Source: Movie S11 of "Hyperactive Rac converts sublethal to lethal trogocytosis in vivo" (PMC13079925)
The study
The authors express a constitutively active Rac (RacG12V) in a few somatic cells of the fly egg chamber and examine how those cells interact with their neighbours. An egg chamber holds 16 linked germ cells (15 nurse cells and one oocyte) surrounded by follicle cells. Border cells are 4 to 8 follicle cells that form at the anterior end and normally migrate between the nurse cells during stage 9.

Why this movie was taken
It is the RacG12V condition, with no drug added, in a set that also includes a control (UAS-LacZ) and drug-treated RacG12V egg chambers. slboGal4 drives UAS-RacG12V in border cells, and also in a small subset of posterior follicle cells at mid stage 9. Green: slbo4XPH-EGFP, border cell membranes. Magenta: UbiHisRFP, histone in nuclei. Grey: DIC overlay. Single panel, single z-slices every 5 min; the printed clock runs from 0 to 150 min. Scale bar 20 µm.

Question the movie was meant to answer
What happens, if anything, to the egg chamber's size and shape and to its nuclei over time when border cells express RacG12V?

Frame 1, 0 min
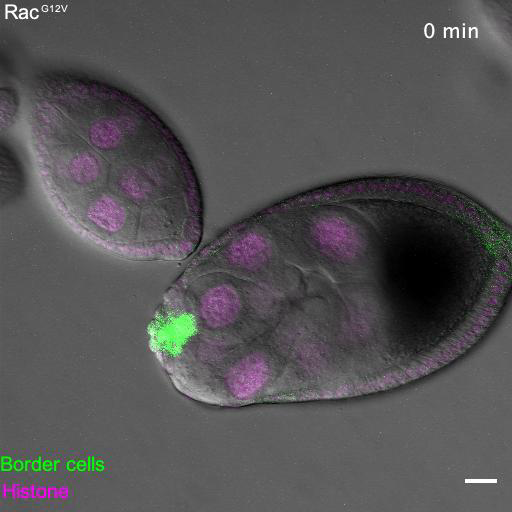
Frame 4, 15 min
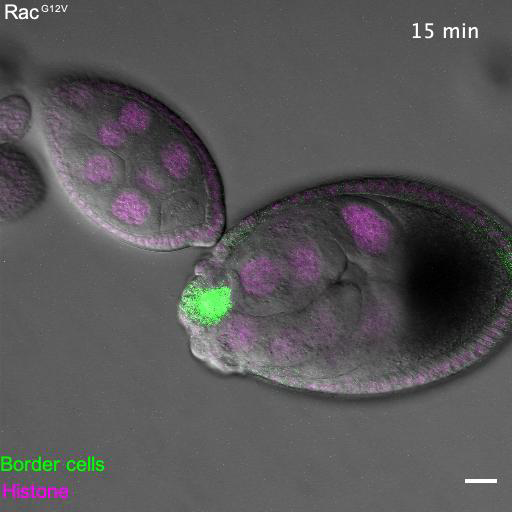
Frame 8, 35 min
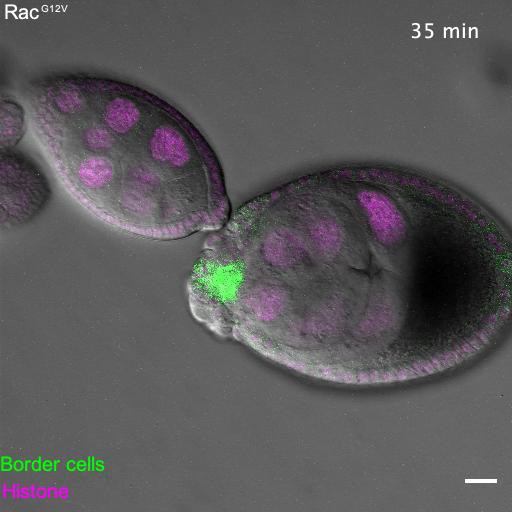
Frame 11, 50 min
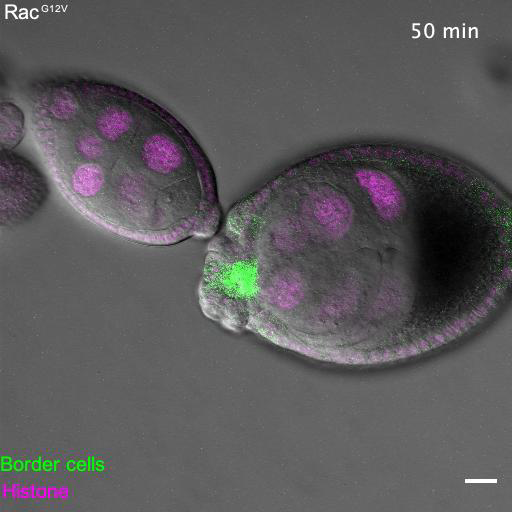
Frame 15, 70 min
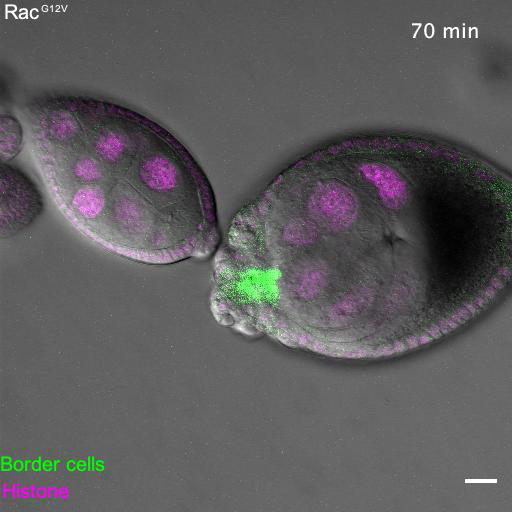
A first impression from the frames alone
The anterior collapses more than an hour before nurse cell chromatin visibly condenses. Frames: the shoulder beside the border cells crumples by 15 min and a notched cap exists by 35 min, while histone clumping in focal nurse cell nuclei is clear only at about 105-110 min. Inference: the early distortion is probably not the shrinkage of cells already executing apoptosis. It could instead come from pulling, nibbling, leakage or follicle cell contraction, with death as a later consequence. Caspase activity that leaves chromatin unchanged could still come earlier, and nuclei out of the plane could have changed sooner.

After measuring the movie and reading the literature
Egg chamber caves in before nuclei condense
In this one fly egg chamber with overactive Rac in its border cells, the front end crumples and the nurse cell mass shrinks over an hour before the clearest nurse cell nucleus visibly clumps, the order of events that the source paper itself reports.

Two tests this claim needs cannot be run: the movie has no caspase reporter, and most nurse nuclei are out of its single plane. What can be said concerns visible condensation in the in-plane nuclei of one chamber.

There the first reader is right. The shoulder beside the border cells is crumpled by 15 min and lobed by 20-35 min. Anterior relief rises from 1.73 to 2.57 in 35 min while mid-chamber is steady; a LacZ control shows no such rise. Traced nurse cell area falls 21% by 35 min and 36% by 100 min, while LacZ grows 22%. The clearest nucleus leaves its earlier texture range at 95-105 min and peaks at 115, a lag of about 80-95 min. One nucleus counts against certainty: the posterior wedge-shaped one is patchy from the start and becomes smaller and brighter early, though the neighbour chamber brightens too.

The order holds elsewhere, the long lag less so. Distortion is clear in 2 of 4 other RacG12V movies: Q-VD, with no condensation to 150 min, and Lysotracker, already lobed at its first frame. It is weak in S4 and BAPTA, where nuclei clump by about an hour or sooner. Only this movie, 1 of 5, shows onset of crumpling and a lag over one hour.

The inference is partly supported. Visible condensation is not needed for distortion, but the paper finds that Q-VD significantly reduces shrinkage, so caspases contribute before nuclei clump. Nor does early mean unrelated to apoptosis: volume decrease precedes caspases in cultured cells, and the authors read it so.

None of it is new. The supplement titles this movie as shrinkage prior to condensation. Fig. 4's title says the same; 4G arrows the cap at +50 min and condensed nuclei at +150 min; 4L plots area; Fig. 8 draws the order. The text describes stretch cells flowing anteriorly like a deflating balloon, which fits work showing that nurse cell pressure flattens them.

The mechanism is open. Shrinkage with passive un-stretching remains the best account here, at 0.55. Against it, the Q-VD chamber forms a deep neck with flat traced area, and SI Fig. S1B shows an uncondensed nucleus at an anterior bulge. Both suggest squeezing, but no tension or myosin measurement exists, and one traced section is not a volume. Volume imaging with a myosin or tension readout under Q-VD would decide.

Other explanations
1. Somatic cells actively constrict or squeeze the germline (0.3). FOR: Q-VD neck with flat area and a nucleus in or beside the neck; SI Fig. S1B shows an uncondensed nucleus at an anterior bulge at +90 min. AGAINST: section area falls in S11; lobes look slack; no myosin or tension data.
2. Bites or leakage as the main volume sink (0.1). FOR: larger bites reported. AGAINST: green area 1658 to 2118 px at most, versus about 11,400 px2 lost in section; dextran stays out of nurse cells before and after condensation. Uptake by unlabelled cap cells is untested.
3. Early low-level caspase activity, not excluded and overlapping with the main explanation. FOR: Q-VD reduces shrinkage. AGAINST: distortion persists in Q-VD (1 movie here; also stated in the text).
4. Focus, roll or mounting (0.05 as the whole account). It can inflate the first 15 min of area loss; lobes last to 150 min.
5. Out-of-plane nuclei condense first (0.1): untestable in S11. The S4 patchy nucleus beside the border cells shows asynchrony is real, and Fig. 3F reports asynchronous cases.

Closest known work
PMC13079925 (source, opened): same movie, sequence and conclusion; differs only in giving no per-chamber lag and no test of follicle contraction. Nothing of the main claim is left as new. PMC3901126 (opened, passages): apoptotic volume decrease precedes and does not need caspases in cultured mammalian cells, with late shrinkage inhibitor-sensitive; same order, different system. PMC7703951 (opened, passages): nurse cell pressure drives anterior follicle cell flattening; explains un-stretching, no Rac or death. PMC6613820 (search result only): stretch cells kill nurse cells by acidification.

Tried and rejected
Automatic tip-to-oocyte length: merged with the neighbour chamber in frames 21-26 and 29, those values dropped. First LacZ shape mask included neighbouring chambers; replaced with fixed discs. A run failed on a library attribute. Hull deficit stayed low (74-124) in Q-VD to 115 min although the neck is plain by eye, so it detects lobes, not necks; anterior relief in Q-VD also fell (2.44 to 1.14) rather than rose. Histone CV misses late compact balls in S13 and S4 and is noisy in S15 (0.22-0.39 before any clumping), so eye and mean intensity were used there. Corrected from my first version: the CV trace is the upper middle nucleus, not the one nearest the oocyte; and 'no clumping before 54 min' in S4 was too strong.

